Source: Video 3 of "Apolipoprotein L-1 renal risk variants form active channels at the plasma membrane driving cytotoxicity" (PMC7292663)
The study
The authors express human APOL1 variants in cultured cells to ask how G1 and G2, the variants associated with kidney disease, act on cells compared with the common variant G0. In the RUSH system used here, tagged APOL1 is held in the endoplasmic reticulum (ER) by a streptavidin hook until added biotin releases it synchronously.

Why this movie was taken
It repeats in CHO (hamster) cells an experiment done in HEK293 cells. Cells were co-transfected for 24 h with RUSH-APOL1 and GCaMP6f, a cytoplasmic calcium sensor (greyscale, brighter when calcium rises; starting brightness differs from cell to cell). Rows from top to bottom: G2, G1, G0. The two columns left of the thick yellow line had no biotin; the five to the right had 80 µM biotin. Each panel is a separate small field. Widefield, one image every 5 min; the printed clock (h:min:s) runs from 00:40:00 to 11:59:53, while the caption says 1 to 12 h after biotin. Scale bar 20 µm.

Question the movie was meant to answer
Do GCaMP6f signal and cell appearance change over time, and does this depend on the APOL1 variant and on its release from the ER?

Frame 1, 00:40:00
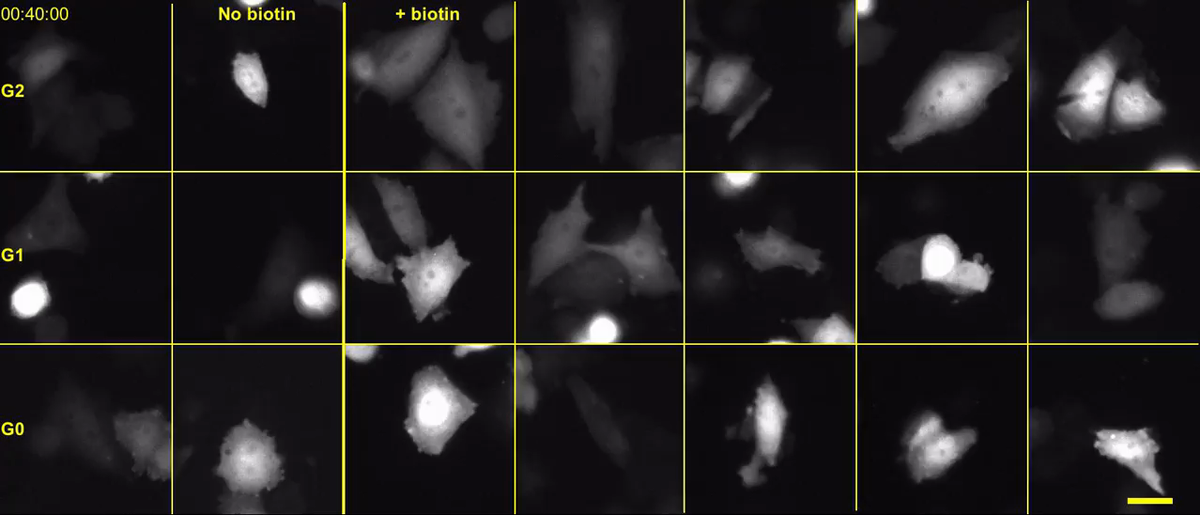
These CHO cells carry human APOL1 tethered in the ER by a streptavidin hook, plus GCaMP6f, which reports free calcium in the cytoplasm. APOL1 itself is not visible here. Resting cells hold cytosolic calcium near 100 nM, more than a thousandfold below the medium, by pumping it out across the plasma membrane and into the ER. Biotin frees APOL1 to leave the ER, probably through the Golgi to the cell surface. APOL1 is known from other work to form cation-permeable channels in membranes, so the test is whether its arrival there lets calcium in and damages the cell, and whether G1 and G2 differ from G0. The unreleased cells show what ER-held protein does by itself.

At 40 min, most cells in all three rows look intact: they are spread and attached, with pointed or ruffled edges, and several show small dark nuclear spots, probably nucleoli. Two G1 cells share a thin bridge or contact. Brightness already varies widely, which mostly reflects sensor expression and cell thickness, so each cell must be compared with itself. A few cells are already round and very bright, including G1 cells without biotin; they could be dividing, loosely attached or sick, so they cannot be credited to release.

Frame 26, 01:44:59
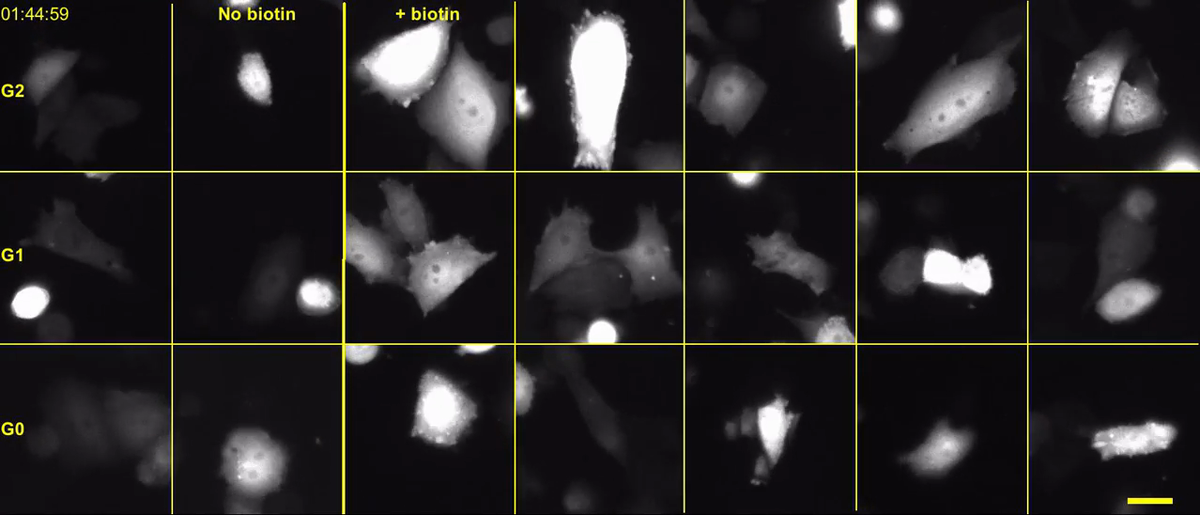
Calcium control now fails in individual G2 cells after release. One elongated cell, steady until about 01:20, begins to brighten at 01:25, is saturated by 01:35 and is still saturated at 01:45. A second starts rising at 01:25 to 01:30 and saturates by 01:40 to 01:45, with its neighbour climbing from 01:40. A rise this large and lasting means calcium is entering the cytoplasm faster than the pumps clear it. The delay would fit APOL1 travelling from the ER and forming channels at the surface: podocytes freed from a block on ER export put APOL1 on the surface within 2 h, and G2 cells started swelling within 1.5 h (PMC10866943). GCaMP6f alone cannot separate influx from ER release. Both saturated cells keep the sensor, so they have not burst, but their edges have become knobbly, probably early blebbing.

Other G1 and G2 cells flash and recover, including one G2 cell without biotin at 01:25, so brief spikes do not require release. In G1, the partner of an already bright, rounded cell also becomes saturated, a less clean case. G0 is not wholly quiet: one released cell lying against another brightens from 01:10, saturates at 01:15 and is gone by 01:20, by lysis or floating away, while its neighbour is unaffected. Unreleased cells show no sustained rise.

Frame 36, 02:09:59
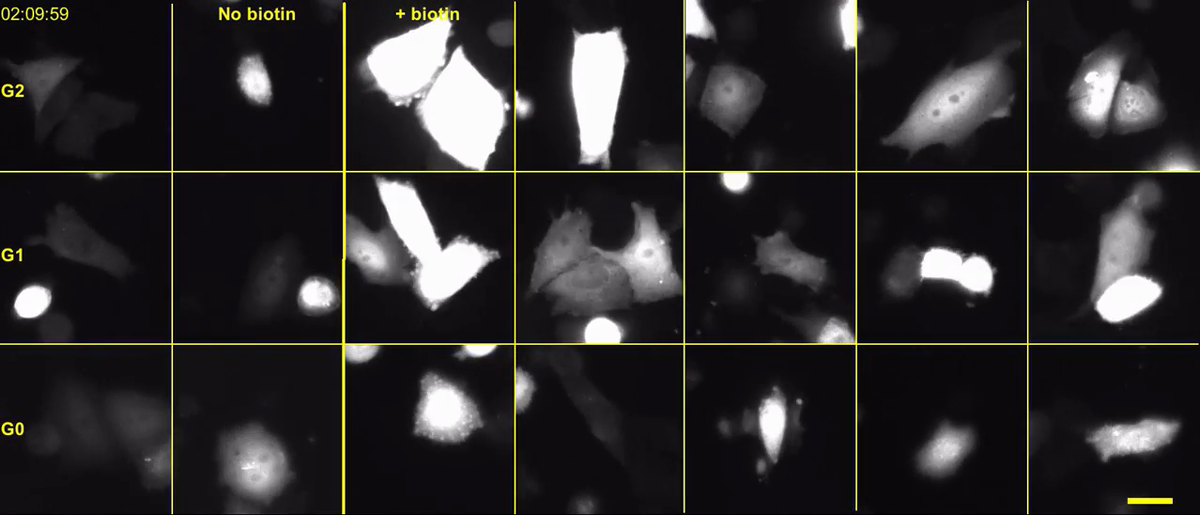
Calcium control now fails in released G1 cells as well, and the failure spreads among G2 cells. The neighbour of the second saturated G2 cell, already rising at 01:45, saturates from its thick centre at 01:50 outward and throughout by about 02:05. In G1, one spread cell rises gradually from 01:55 and the cell touching it jumps between 02:00 and 02:05; both are saturated by 02:10. Another G1 cell saturates too, and its partner is climbing. Three contacting G1 cells brighten together only at 02:10, too recently to call sustained.

None of the saturated cells dims, so calcium entry into the cytoplasm probably still outpaces the pumps, though saturation hides any further rise. The staggered onsets probably reflect differing APOL1 dose or arrival time; three G2 fields remain near their starting level. The elongated G2 cell's knobs have largely smoothed away, which weakens the blebbing reading there; swelling could flatten such folds.

G0 cells show no comparable rise in this interval. An unreleased G1 cell flashes at 02:05 and recovers by 02:10, so its clearance still works.

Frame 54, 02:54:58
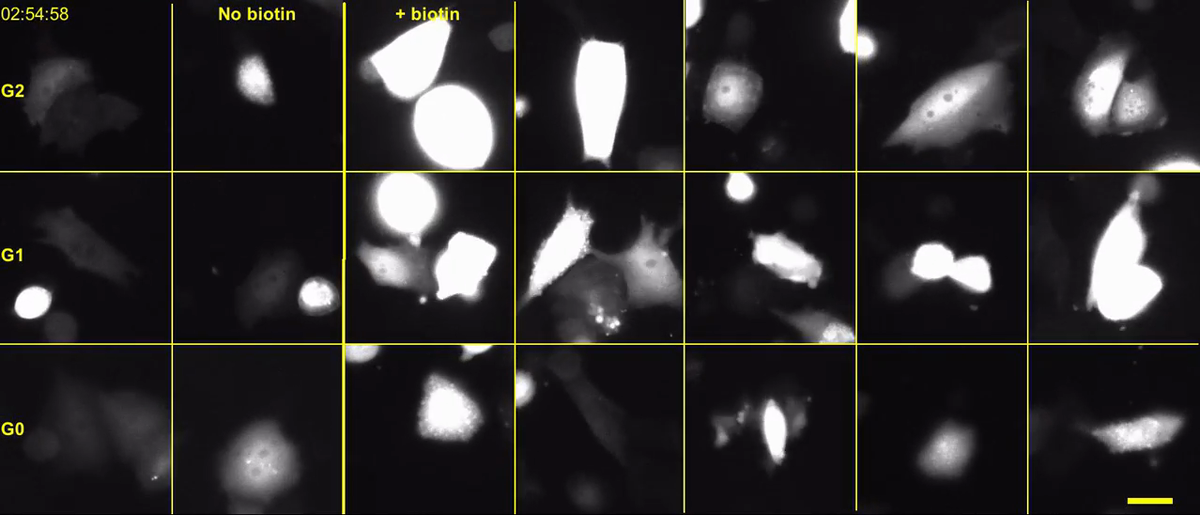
Released G2 and G1 cells that lost calcium control are now losing their attached shape. The later G2 cell's knobbly margin smooths by about 02:30, and between 02:50 and 02:55 its corners pull in to a round outline. A saturated G1 cell shortens into an oval between 02:20 and 02:25, then rounds, while its partner retracts and blebs. High calcium can detach adhesions and weaken the cortex; the smooth rounding also suggests swelling, probably from salt and water following cation entry, though glare from saturation enlarges outlines.

New failures continue. The G1 partner that was climbing at 02:10 saturates by 02:20 to 02:25. The brightening in the three contacting G1 cells at 02:10 was transient, gone by 02:15, yet one of them saturates between 02:45 and 02:55, its edge turning knobbly, and a separate G1 cell brightens and contracts. A G1 cell already round and bright drifts in and, between 02:30 and 02:35, is replaced by bright specks: lysis or floating away, with an uncertain link to APOL1.

Of the three quiet G2 fields, one starts a slow climb after 02:40 and the other two still hold out; G0 and unreleased cells show no comparable change.

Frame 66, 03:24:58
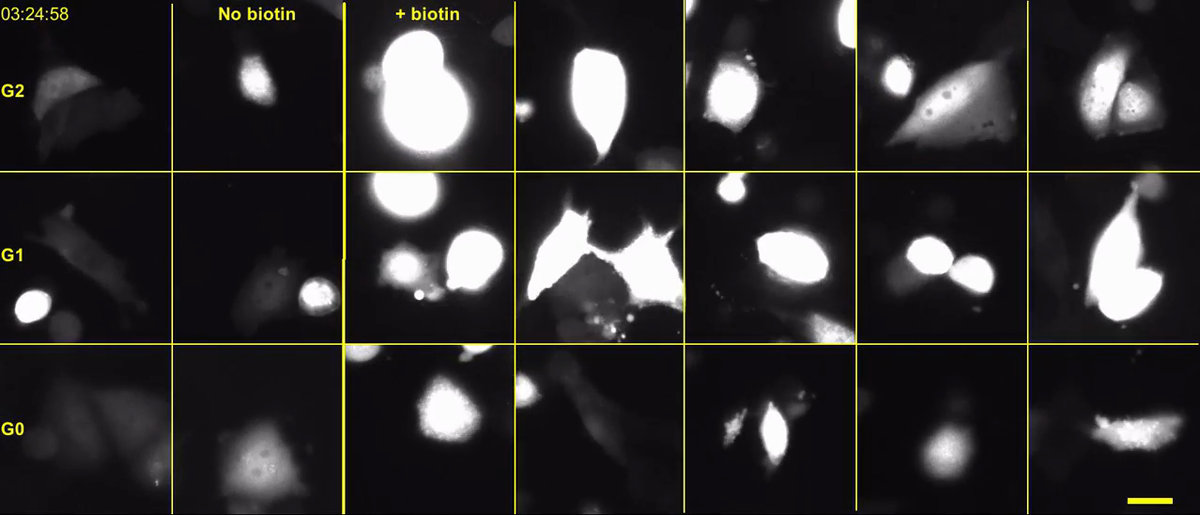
Calcium control fails in two more cells after release. The G2 cell that had been climbing slowly surges after 02:55, its thick centre first, and is saturated in its centre by 03:10 and over nearly the whole cell by 03:25. In the G1 trio, the second cell climbs from 03:00 and saturates by about 03:10, shortly after its partner. The dim cell touching both stays dim, so contact alone does not spread the failure; each cell probably depends on its own APOL1 dose.

Already saturated cells keep losing their attachments: the elongated G2 cell narrows to a point at one end, and a contracted G1 cell becomes a smooth, larger oval, consistent with swelling. Another G1 cell pushes out blebs from 03:10 to 03:20 and then smooths again. Those blebs were probably retracted or merged into the swelling cell, so blebbing here is not a one-way step to rupture. The less bright G1 cell beside it pulls in around a bright core; thickening as it contracts could add to any calcium rise.

Some G0 cells brighten or round slightly, but none shows a comparable surge, and neither do unreleased cells.

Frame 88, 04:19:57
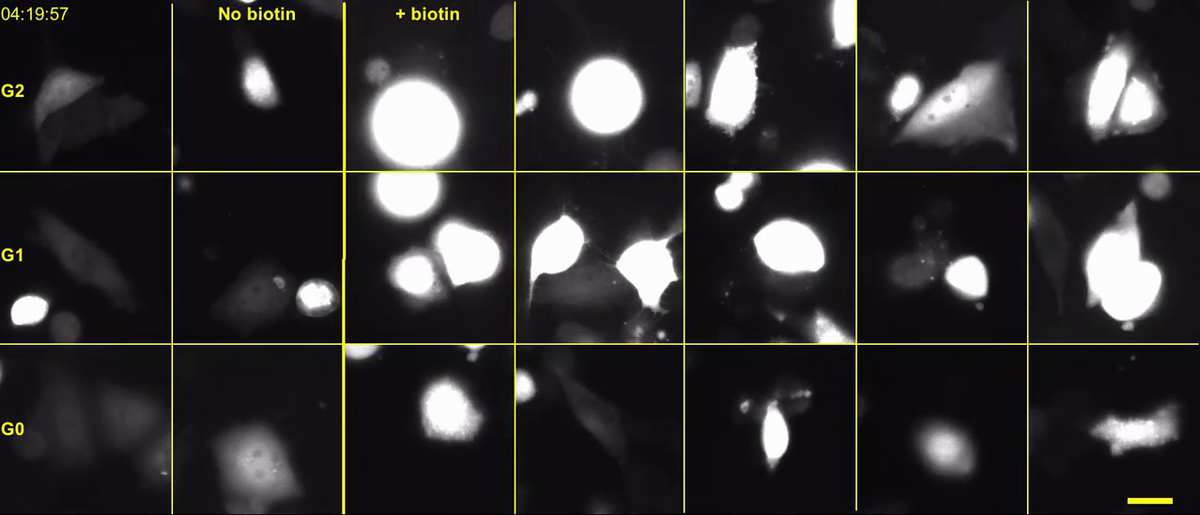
Calcium-overloaded cells now go from rounding to outright loss. In G1, one of a saturated touching pair enlarges with a ragged margin by 03:50, dims by 04:00 and is gone by 04:05, leaving specks over a dim neighbour that was already there. Graded dimming favours rupture and sensor leakage over simple detachment, probably because the swollen membrane gave way. The upper of two touching G2 spheres blurs at 04:15 and by 04:20 is only a faint haze with specks in place, which again fits lysis better than floating off.

The elongated G2 cell pulls in its tapered end by 03:50, leaving a thin retraction fibre that beads and fades, and becomes a smooth sphere: adhesion has failed, and swelling probably helps. The saturated G1 cells of the trio draw apart, while the third stays dim.

A G2 holdout, a contacting pair, starts to fail after 04:05, nearly saturating by 04:20; one spread G2 cell still controls its calcium.

A released G0 cell shows what intact control looks like. At 03:30 it flares brightly, with fainter signal in cells beside it, and by 03:35 it is back at its starting level with its shape unchanged. So G0 cells can have large calcium transients, but this one clears them within one 5-minute interval. Unreleased cells show no comparable surge.

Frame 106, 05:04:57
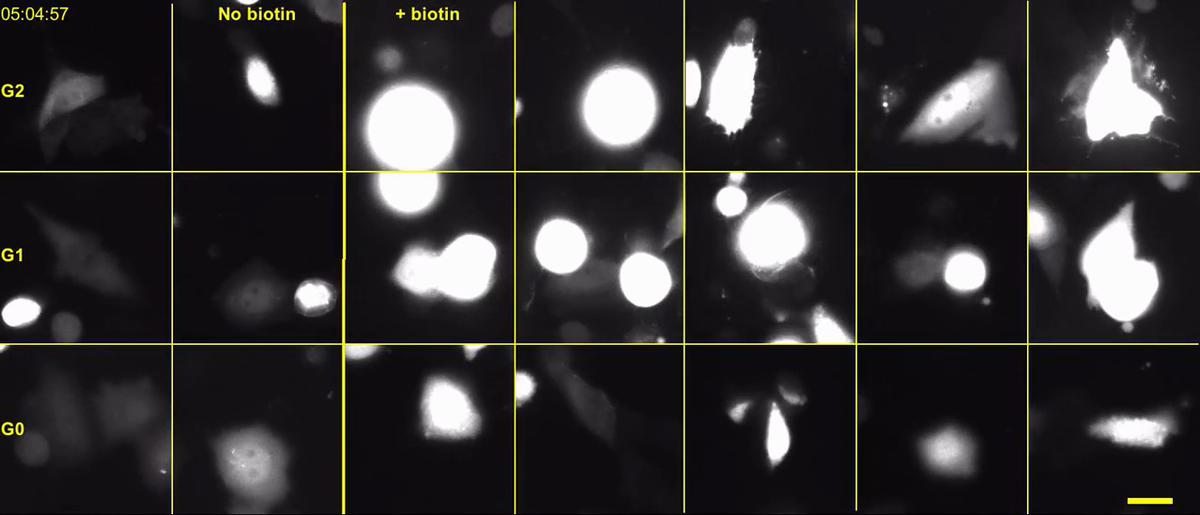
Calcium-overloaded G2 and G1 cells are now losing their remaining grip on the substrate. The contacting G2 pair saturates throughout by about 04:35 and can no longer be told apart by 04:50; by 05:05 it has contracted to a narrow mass, leaving fibres and specks where its edge had been. In G1, the two failed trio cells lose their last points and become spheres, and another oval rounds abruptly between 04:45 and 04:50, trailing thin curved strands, probably membrane or retraction fibres still stuck down. Detachment and swelling probably both contribute. The third trio cell stays dim.

A small bright cell beside the spread G2 holdout dims by 04:30 and is reduced to specks, again suggesting lysis. The holdout keeps its calcium in check, though one corner draws in. A G2 cell at a field's edge, already bright on a plateau, rises to saturation between 04:50 and 05:05, as does a spread G1 cell at another edge. New failures therefore probably still occur more than four hours on, although only slivers of these cells are in view and movement could contribute.

G0 and unreleased cells show no comparable surge and swelling, though some G0 cells remain bright or compact.

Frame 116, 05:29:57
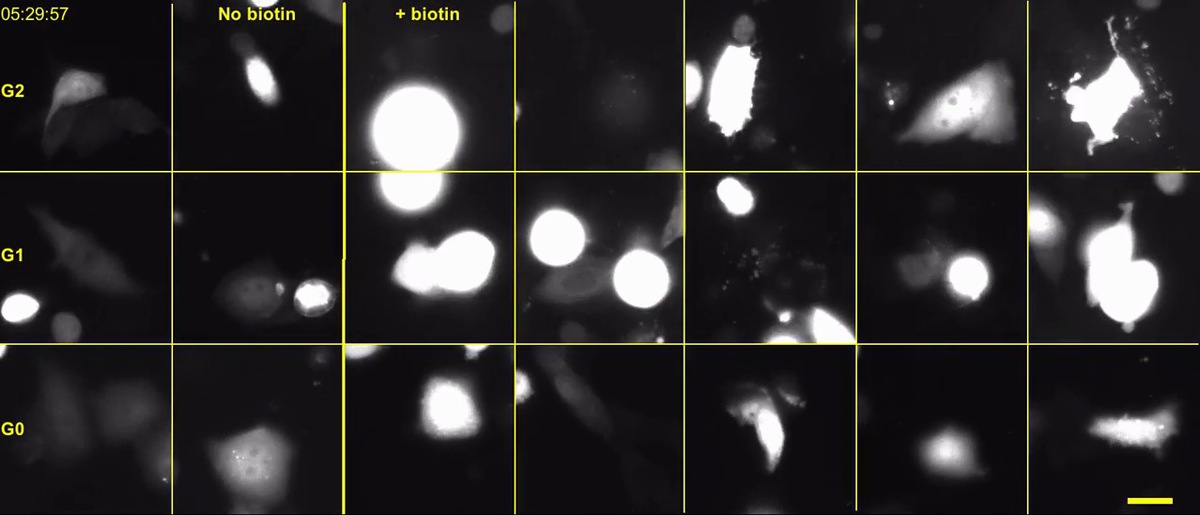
Two calcium-overloaded cells now lose their cytoplasmic contents, one G1 and one G2. The rounded G1 cell with curved strands shrinks and blurs into a halo by 05:10, is a faint ghost by 05:15 and only specks by 05:20. The G2 sphere, about 32 µm across, is still saturated at 05:25, but its saturated area is about a quarter smaller than at 05:15, perhaps early leakage; by 05:30 a faint, speckled trace remains in its place. The in-place remnants favour rupture and sensor leakage over floating away, since calcium recovery would dim the sensor but should leave a visible cell. Probably the swollen membrane gave way, over about 10 min in each.

The failed G2 pair keeps contracting, and between 05:15 and 05:25 its margin breaks into beaded strands and small loops, probably collapsing retraction fibres and membrane blebs.

The spread G2 holdout and the third G1 trio cell still avoid saturation. A released G0 spindle cell broadens toward its neighbours by 05:30 without ballooning. Unreleased cells show no rupture.

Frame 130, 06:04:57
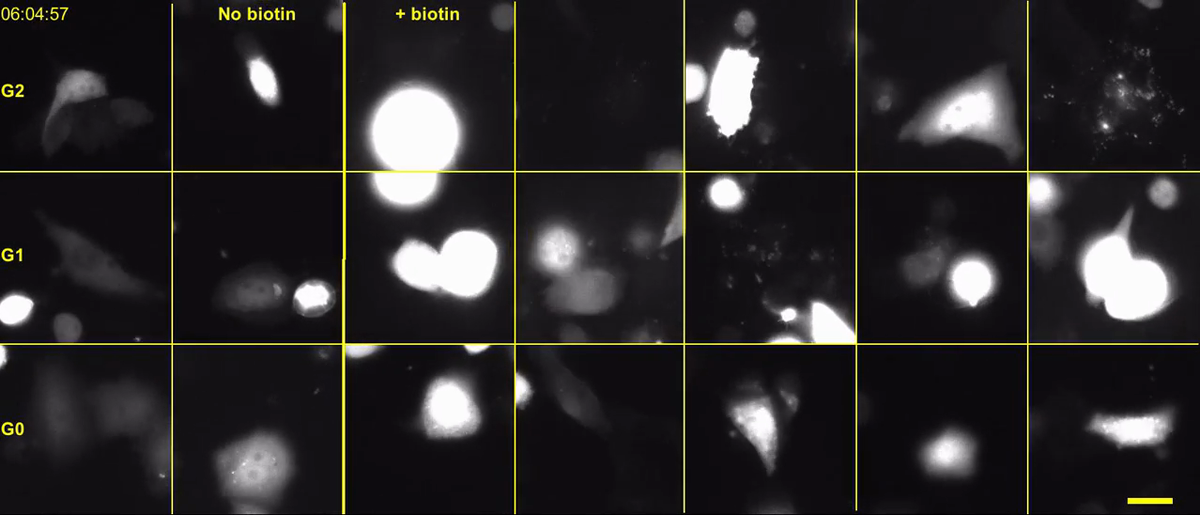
Calcium-overloaded cells are now giving way quickly. The contracted G2 pair is still saturated at 05:30, but by 05:35 only a faint cloud, specks and one small bright sphere remain, and that sphere shrinks to a speck by 05:45. Loss within one interval with remnants in place fits plasma-membrane rupture; the sphere was probably a resealed bleb that kept its sensor for about ten minutes more.

Both saturated G1 trio cells also fail. One is saturated at 05:50 and only a dim disc at 05:55; the other holds until 06:00 and drops to a dim, mottled disc at 06:05, probably caught while leaking. The third cell, dim until now, compacts, brightens modestly and loses its dark nuclear outline, so its resistance may be ending. The touching G1 pairs in two other fields grow smoother and rounder, consistent with swelling.

The spread G2 holdout brightens in its thick centre yet extends one corner, so it still has motility. An unreleased G2 cell flashes at 05:35 and recovers by 05:40. G0 cells show no surge or rupture.

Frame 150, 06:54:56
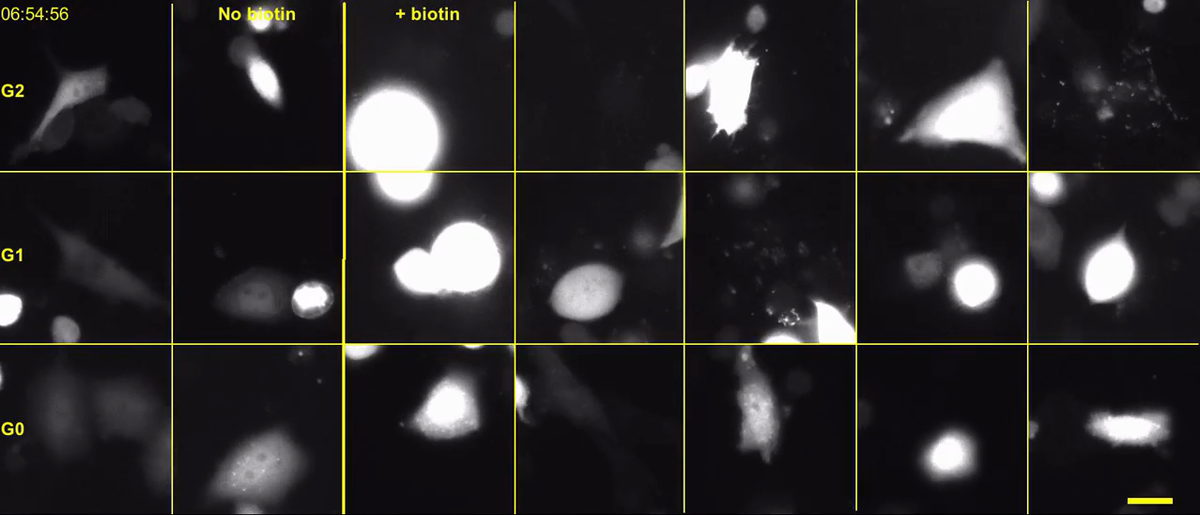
Calcium control now fails in the last spread G2 cell. Its bright centre expands, especially after 06:30, until nearly the whole cell saturates by 06:55. It stays broadly attached, so rounding alone cannot explain the brightening; lower APOL1 dose or better pumping probably delayed it.

Overloaded cells keep rupturing. In one touching G1 pair, one partner bulges out at 06:10 to 06:15 and is only a faint cloud by 06:20, while the other stays saturated. That sharp difference argues that their cytoplasms were separate. The mottled G1 trio cell is gone by 06:10, supporting leakage; its surviving partner becomes a smooth oval and brightens slowly without saturating. A small G1 sphere also breaks into specks between 06:40 and 06:45.

The saturated G2 sphere, about 38 µm across, drifts with little lasting change in size, while another G2 cell retracts between spiky fibres. One released G0 cell broadens and dims, still able to remodel its shape; another compacts and brightens, but does not balloon. An unreleased G2 cell elongates without calcium overload.

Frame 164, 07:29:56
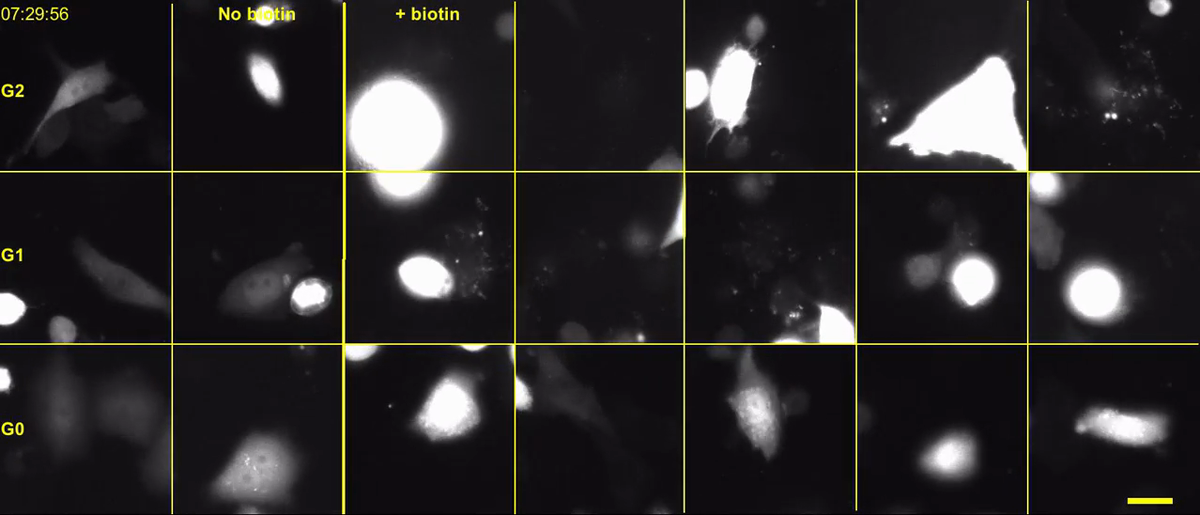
The last cell of the G1 trio loses calcium control and ruptures within about 15 min. Already a smooth oval, it brightens sharply at 07:05, saturates and pushes out broad blebs by 07:10, and at 07:20 is a faint disc of the same outline in the same place, gone by 07:25. A ghost in place means the sensor drained out before the cell disappeared, which favours lysis over floating away. Because the cell rounded before the surge, saturating calcium was not needed for that shape change; modest calcium entry or swelling may have begun earlier. The blebs probably form where membrane tears from a weakened cortex.

Rupture is as clear in the touching G1 pair: the larger partner elongates at 07:15 and is a dim cloud with specks by 07:25, while the smaller stays saturated, again indicating separate cytoplasms.

The last spread G2 cell saturates fully and its margin turns knobbly by 07:30, though it stays attached. The spiky G2 cell smooths toward an oval with a short tail, and a pointed G1 cell becomes a sphere by 07:00. G0 and unreleased cells show no comparable surge or rupture.

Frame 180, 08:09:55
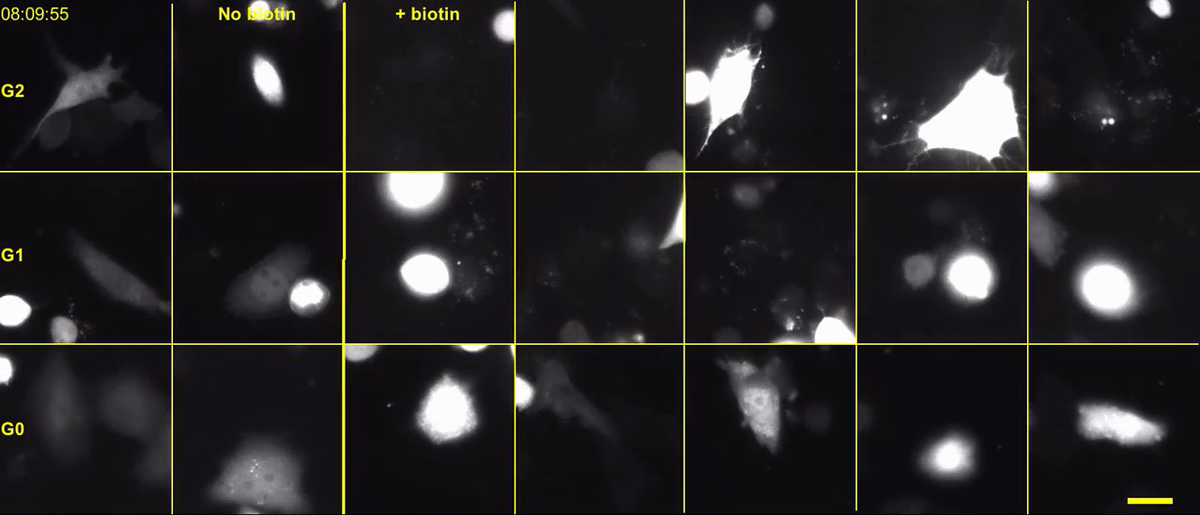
The large G2 sphere, calcium-overloaded for hours, now loses its contents within about 10 min. It is still saturated but slightly smaller at 07:35, a faint round haze at 07:40 and gone by 07:45. The fading disc in its old position favours membrane rupture and sensor leakage, the shrinkage perhaps marking early leakage; lifting out of focus could also blur it, and few specks remain to settle this.

The last spread G2 cell begins to detach. Its corners and base pull inward, mainly after 07:50, leaving fine retraction fibres by 08:10. It saturated well before this, so here overload precedes contraction. The spiky G2 cell turns angular again and draws out a long tapered tail, so some adhesions still resist its contraction. The remaining G1 pair member grows rounder.

Released G0 cells keep textured, ruffled margins, and one spreads its upper end, without ballooning or rupture. An unreleased G0 cell also spreads, with no calcium surge.

